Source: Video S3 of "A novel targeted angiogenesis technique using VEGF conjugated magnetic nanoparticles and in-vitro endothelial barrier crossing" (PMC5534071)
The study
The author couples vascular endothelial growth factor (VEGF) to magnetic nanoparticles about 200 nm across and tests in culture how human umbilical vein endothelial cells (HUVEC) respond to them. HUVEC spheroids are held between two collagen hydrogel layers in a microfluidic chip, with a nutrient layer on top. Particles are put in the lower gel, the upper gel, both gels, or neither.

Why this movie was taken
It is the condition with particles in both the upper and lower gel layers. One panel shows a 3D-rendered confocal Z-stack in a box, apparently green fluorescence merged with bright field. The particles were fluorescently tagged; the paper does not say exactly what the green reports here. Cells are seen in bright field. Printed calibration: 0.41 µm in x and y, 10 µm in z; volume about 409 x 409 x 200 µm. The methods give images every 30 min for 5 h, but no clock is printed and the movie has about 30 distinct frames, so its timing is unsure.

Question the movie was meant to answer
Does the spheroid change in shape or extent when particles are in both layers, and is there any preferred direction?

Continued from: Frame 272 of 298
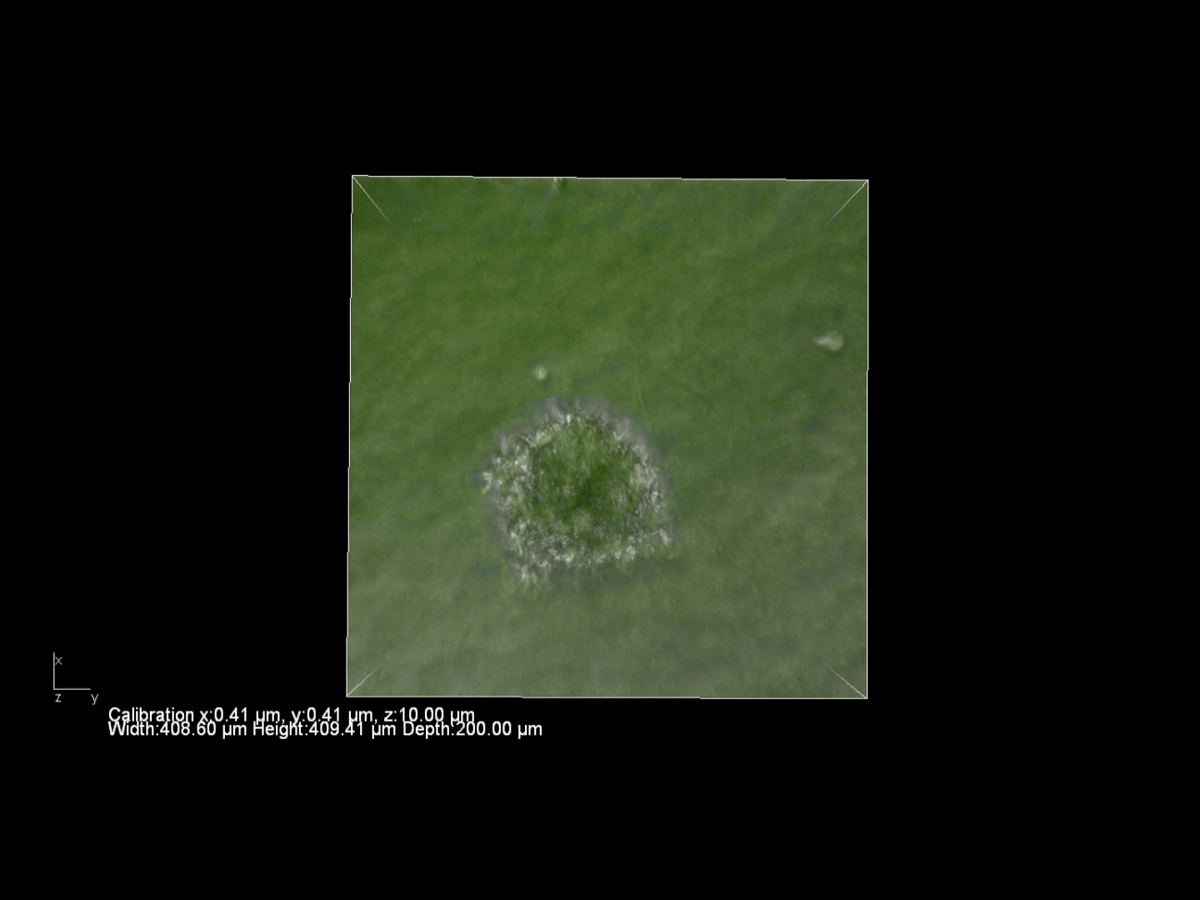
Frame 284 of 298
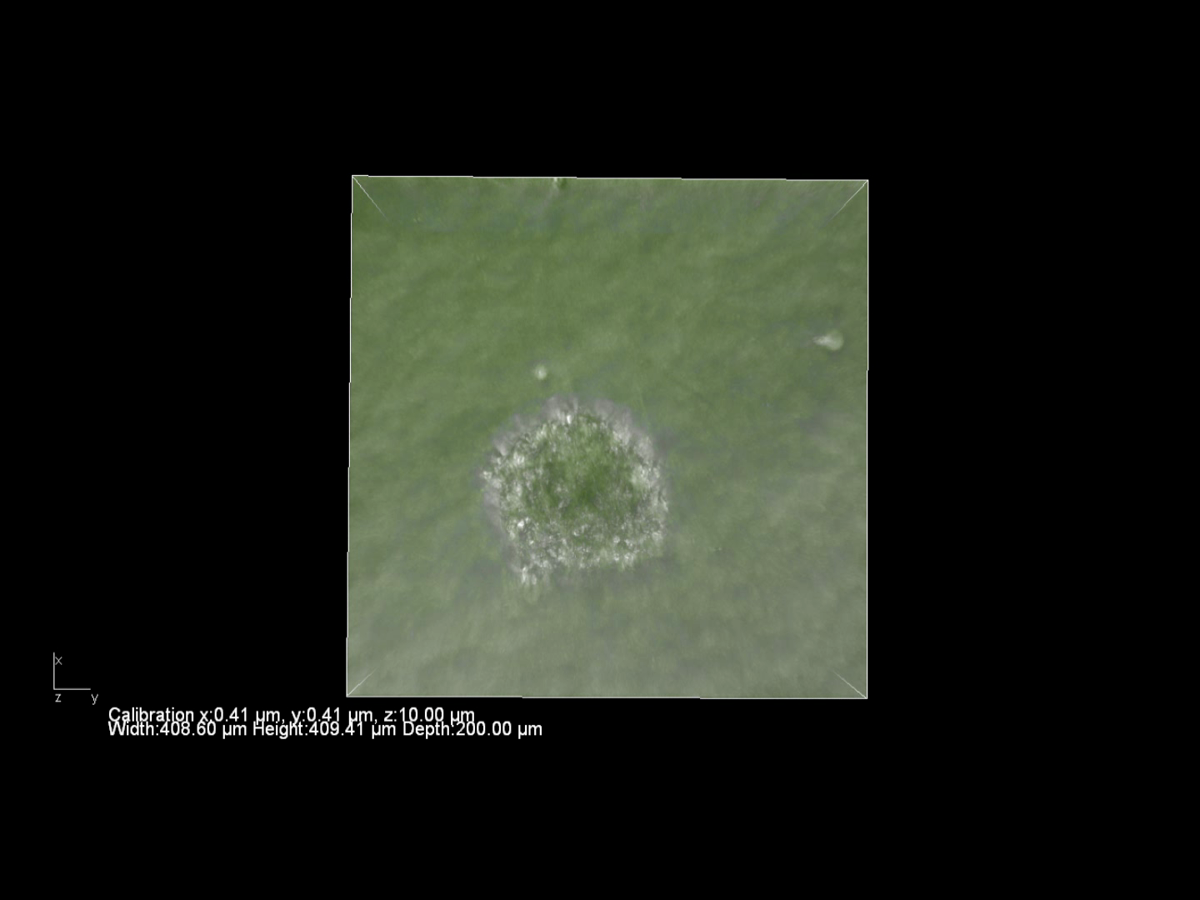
The endothelial cells are reshaping the margin with little further extension of the spheroid. At the shorter-process corner, the pointed tip draws back about 5 µm and becomes blunter, while the neighbouring edges fill out by a similar small amount. Probably the leading cells lost grip or contracted while neighbours spread beside them, although a focus change could soften the tip too. The long-process corner keeps its spikes at about the same depth, and the nearer stray body stays still.

A pale rim widens around the cap facing that body, and returns between the long-process corner and the flank that earlier carried the knob. That recurrence suits thin cell edges that repeatedly spread and withdraw, but the whole field, empty gel included, also becomes brighter in bright field, which would make faint edges easier to see.

The same brightening limits the reading of the mottling that now extends farther into the core, which need not mean cell rearrangement. Fluorescence falls by about a quarter across core and gel together, so it does not report a cell response. The footprint stays near 150 µm, with the flank beside the shorter-process corner still the farthest advanced.

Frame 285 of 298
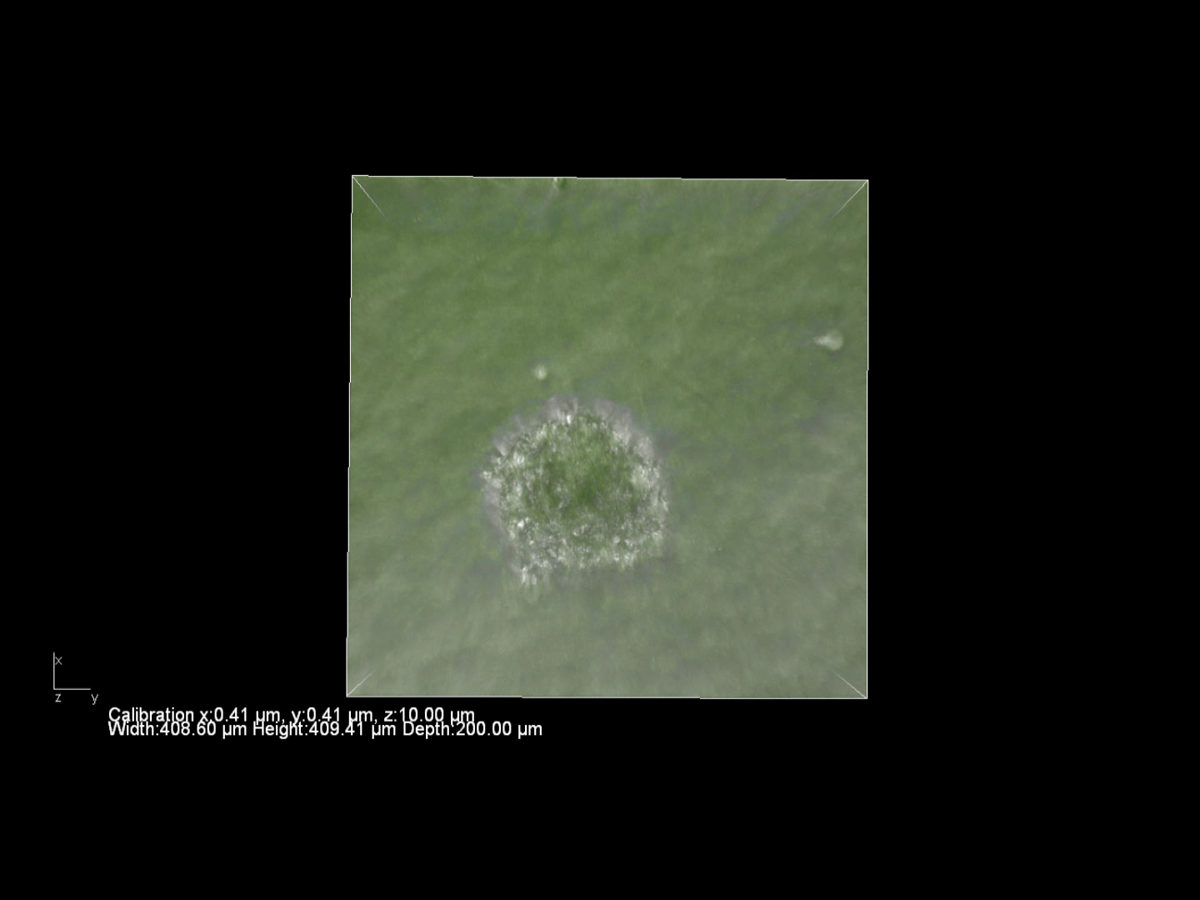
The endothelial cells show no detectable change over this single frame step. The blunted shorter-process corner, the spikes at the long-process corner, the pale rim around the cap and the mottled core all match the previous image, and both stray bodies stay in place. As with the earlier still pair, this is one recorded time point shown twice, so it cannot show that the cells have paused or that their adhesions have stabilised.

The retraction and rim widening described in my last note are therefore neither confirmed nor reversed here. Whether thin cell edges really spread and withdraw in cycles would need another distinct image at matched brightness. The slow growth near 150 µm and the modest bias toward one flank still rest on the longer comparisons.

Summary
VEGF held on particles should activate VEGFR2 on the spheroid's outer endothelial cells. In other work, this promotes actin-driven protrusion and tip-cell selection, while integrins grip collagen and cell-cell junctions hold the group together. The movie holds 11 distinct images, which fits one every 30 min for 5 h. At frame 1 the spheroid is compact, about 110–120 µm across. By frame 44 (about 1 h) edge cells have pushed out two short processes and the mass reaches about 135 µm. By frame 91 protrusions occupy three flanks, at about 140 µm. By frame 134 (about 2.5 h) the longest process has become a broad wedge, the shorter one a corner, and the third has rounded up and gone. By frame 181 cells advance toward the nearer stray body, making the outline roughly pentagonal. From about frame 224 to 285 edge cells keep reshaping the margin, while the footprint grows only slowly near 150 µm. The outer cells therefore spread collectively and produce no long sprout. HUVEC spheroid sprouting has been scored at 24 h in other work (PMC2739223), so 5 h may simply be early. It is also too short for division to contribute much.

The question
The movie answers partly. The spheroid clearly changes in shape and extent: frames 1, 91 and 224 show a compact, slightly squared mass becoming a wider, cornered one, and its projected area grows by roughly half or more. Cells gain ground on most flanks, and individual protrusions come and go. There is still a modest in-plane bias: relative to the stray bodies, the flank beside the shorter-process corner creeps outward almost throughout and gains about 20–25 µm, against about 10 µm on the opposite flank. One spheroid cannot show what sets this bias, and it lies across, not along, the axis that separates the particle layers. The near-axial view cannot separate upper from lower gel. In the companion particle-free movie, seen obliquely, the spheroid's overall width hardly changes, but its outline also fills out and its surface turns granular. With one spheroid per movie and different views, the comparison cannot show that VEGF caused the spreading.

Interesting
1. The first long process does not become a sprout; by frame 134 it has merged into a wedge. Neighbours may catch up with a leader that lacks a stable advantage, as endothelial cells in other sprouts overtake one another (PMC4961802), perhaps because ligand is everywhere. Confidence: moderate for the merging, low for the cause. Test: mosaic nuclear labels, a Notch inhibitor, and uniform versus one-sided particles.

2. The margin becomes polygonal, with spiked corners and straighter edges. Anchored cells may hold the corners while actomyosin tension straightens the edge between them. Confidence: high for the shape, low to moderate for tension. Test: image collagen fibres and F-actin, cut the edge with a laser, and inhibit ROCK or myosin II.

3. The footprint widens while the pale ring inside the spheroid gives way to mottling. The spheroid may be flattening along the interface between the gels rather than invading them. The particle-free spheroid also changes from a smooth dome to a granular, flatter-looking top, so flattening may need no particles. Confidence: low, because projection, focus and a late brightness change affect the core. Test: label membranes and nuclei, then measure height and volume in side views, with and without particles, and with a spheroid inside a single continuous gel for comparison.

